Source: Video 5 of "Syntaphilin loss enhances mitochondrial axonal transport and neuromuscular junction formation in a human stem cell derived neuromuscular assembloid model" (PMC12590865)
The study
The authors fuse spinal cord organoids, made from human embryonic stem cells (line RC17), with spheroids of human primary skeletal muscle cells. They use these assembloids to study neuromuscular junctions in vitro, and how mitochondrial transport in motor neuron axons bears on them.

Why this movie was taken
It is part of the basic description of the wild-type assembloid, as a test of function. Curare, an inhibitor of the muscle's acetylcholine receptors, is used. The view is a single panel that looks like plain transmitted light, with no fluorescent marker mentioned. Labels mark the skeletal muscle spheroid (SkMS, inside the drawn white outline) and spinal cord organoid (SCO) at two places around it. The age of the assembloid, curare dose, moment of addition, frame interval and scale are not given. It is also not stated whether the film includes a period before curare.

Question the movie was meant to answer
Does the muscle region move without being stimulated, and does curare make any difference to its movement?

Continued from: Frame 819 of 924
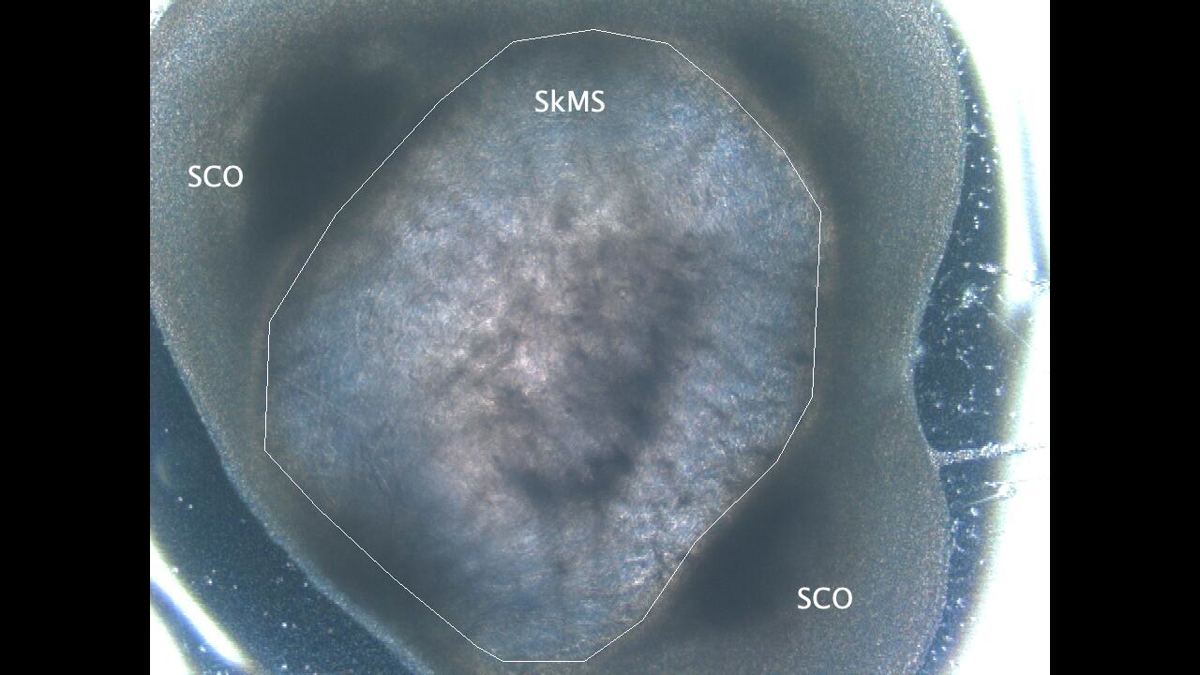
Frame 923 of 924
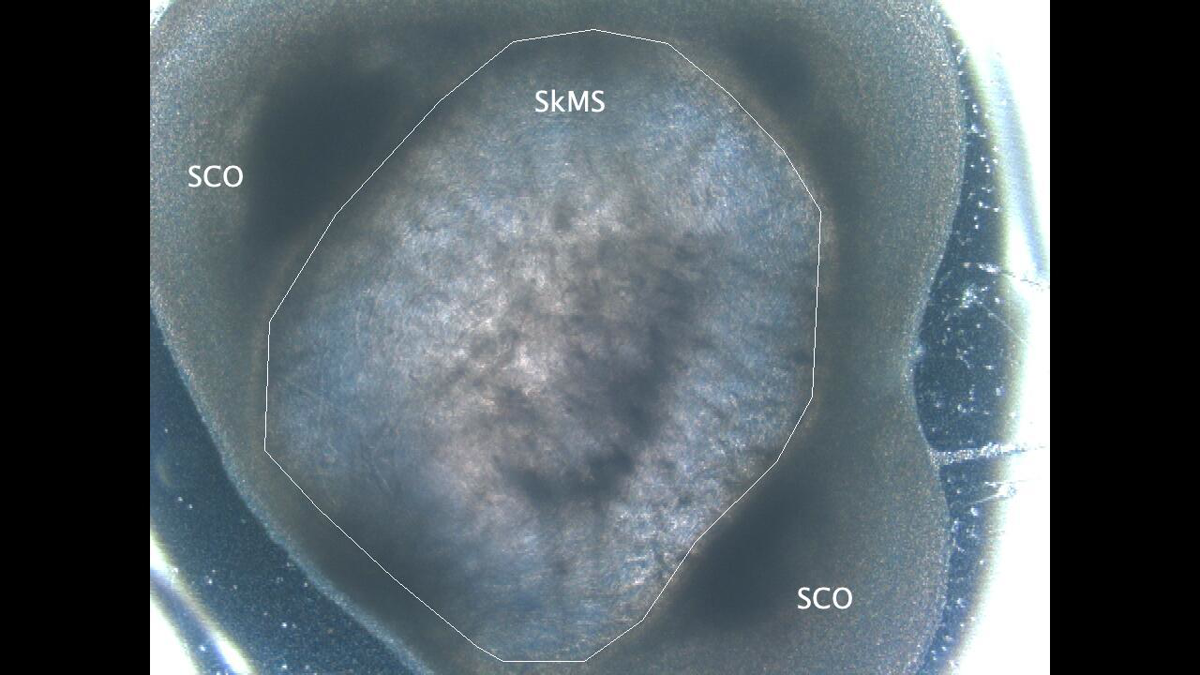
The muscle ends the film partly silenced, with curare presumably still occupying nicotinic receptors. The broad flank stays quiet. The border myotubes still twitch about five times, and the small patch in the opposite flank flickers more often than in the two preceding stretches. The liquid edge beyond the smooth spinal cord rim changes only slightly.

The whole sequence runs from repeated, unstimulated twitching of one flank, through about 100 frames of continuing movement after the curare label, to lasting silence of most of that flank with two small groups still active. The simplest explanation is that spinal motor axons were spontaneously releasing acetylcholine onto many of these myotubes, and that curare removed this drive as it diffused in. If so, the tissues had formed working synapses.

The remaining twitches are either independent of acetylcholine or only partly blocked. Their increase in the opposite patch could mean that block there is not stable. These are inferences: the film shows neither washout nor a vehicle control to exclude an effect of handling, and direct stimulation was not tried.

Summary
The assembloid places human muscle against spinal cord tissue, so motor axons could reach myotubes and trigger shortening by releasing acetylcholine. No axon or synapse is visible without labels. Times are frame numbers, because the interval is unknown.

From frame 1 to about 370, one muscle flank twitched repeatedly without applied stimulation. Tissue beside the core jerked in about 17 bouts and the streaks near the border more than 20 times, mostly at different moments, each for a few frames. A small patch in the opposite flank also moved. Most of the core and the spinal cord tissue stayed put, and the whole spheroid never visibly shortened.

A probable pipette shadow first appeared near 373 and covered the flank by 389; the curare label was present by 391. Until about 421, moving shadow and liquid made the response unreadable. From 421 to about 490 the flank still moved, although its strongest core-side jerks were weaker. Between about 490 and 505 most of the flank fell silent and stayed so to 923. The border group was still for most of 511 to 573, then twitched on to the end, and the opposite patch also continued at times.

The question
The movie largely answers this. The muscle moves without being stimulated, in brief local twitches (frames 1 to 370). After curare, most of the active flank stops about 100 frames later (490 to 505): tissue beside the core shows no twitch from 505 to 923. The effect is incomplete, because the border group still twitches about 19 times in that period and a small opposite patch about 13 times.

This fits spontaneous motor neuron drive through acetylcholine receptors for most of the flank. The same study's film of muscle without spinal cord tissue shows only slow drift and no twitches, although it is short and is a separate preparation. In another human neuromuscular culture, 10 micromolar curare also stopped contraction (PMC10730704). Frames 389 to 421 cannot be used, and settling liquid adds some flicker up to about 500. Without a vehicle control or washout, handling could still contribute.

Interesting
First, curare silenced tissue beside the core but spared the border streaks and a small opposite patch. These myotubes may be self-excitable, or acetylcholine may outcompete a partial block; in other human co-cultures some contraction survives tubocurarine (PMC7909653). I am confident of the pattern, not its cause. A higher dose, an irreversible receptor blocker and a sodium channel blocker, with calcium imaging at the same sites, would separate these.

Second, core-side and border twitches came mostly at different moments, and the core-side tissue returned to the same pattern each time. They may be separate motor units. I am confident that the movements recur, and less sure of the motor unit reading. Optogenetic stimulation of a few motor neurons at a time, with motion tracking, would test it.

Third, the flank stopped about 100 frames after the label, and the muscle's margins eased outward by about a tenth of a percent of its width at the same time. The delay suits diffusion into dense tissue, and the outward easing may be a small loss of tension. I am confident of the delay and have low confidence in the tension, because the liquid was settling too. Measuring force with curare, vehicle alone and a myosin inhibitor would decide.

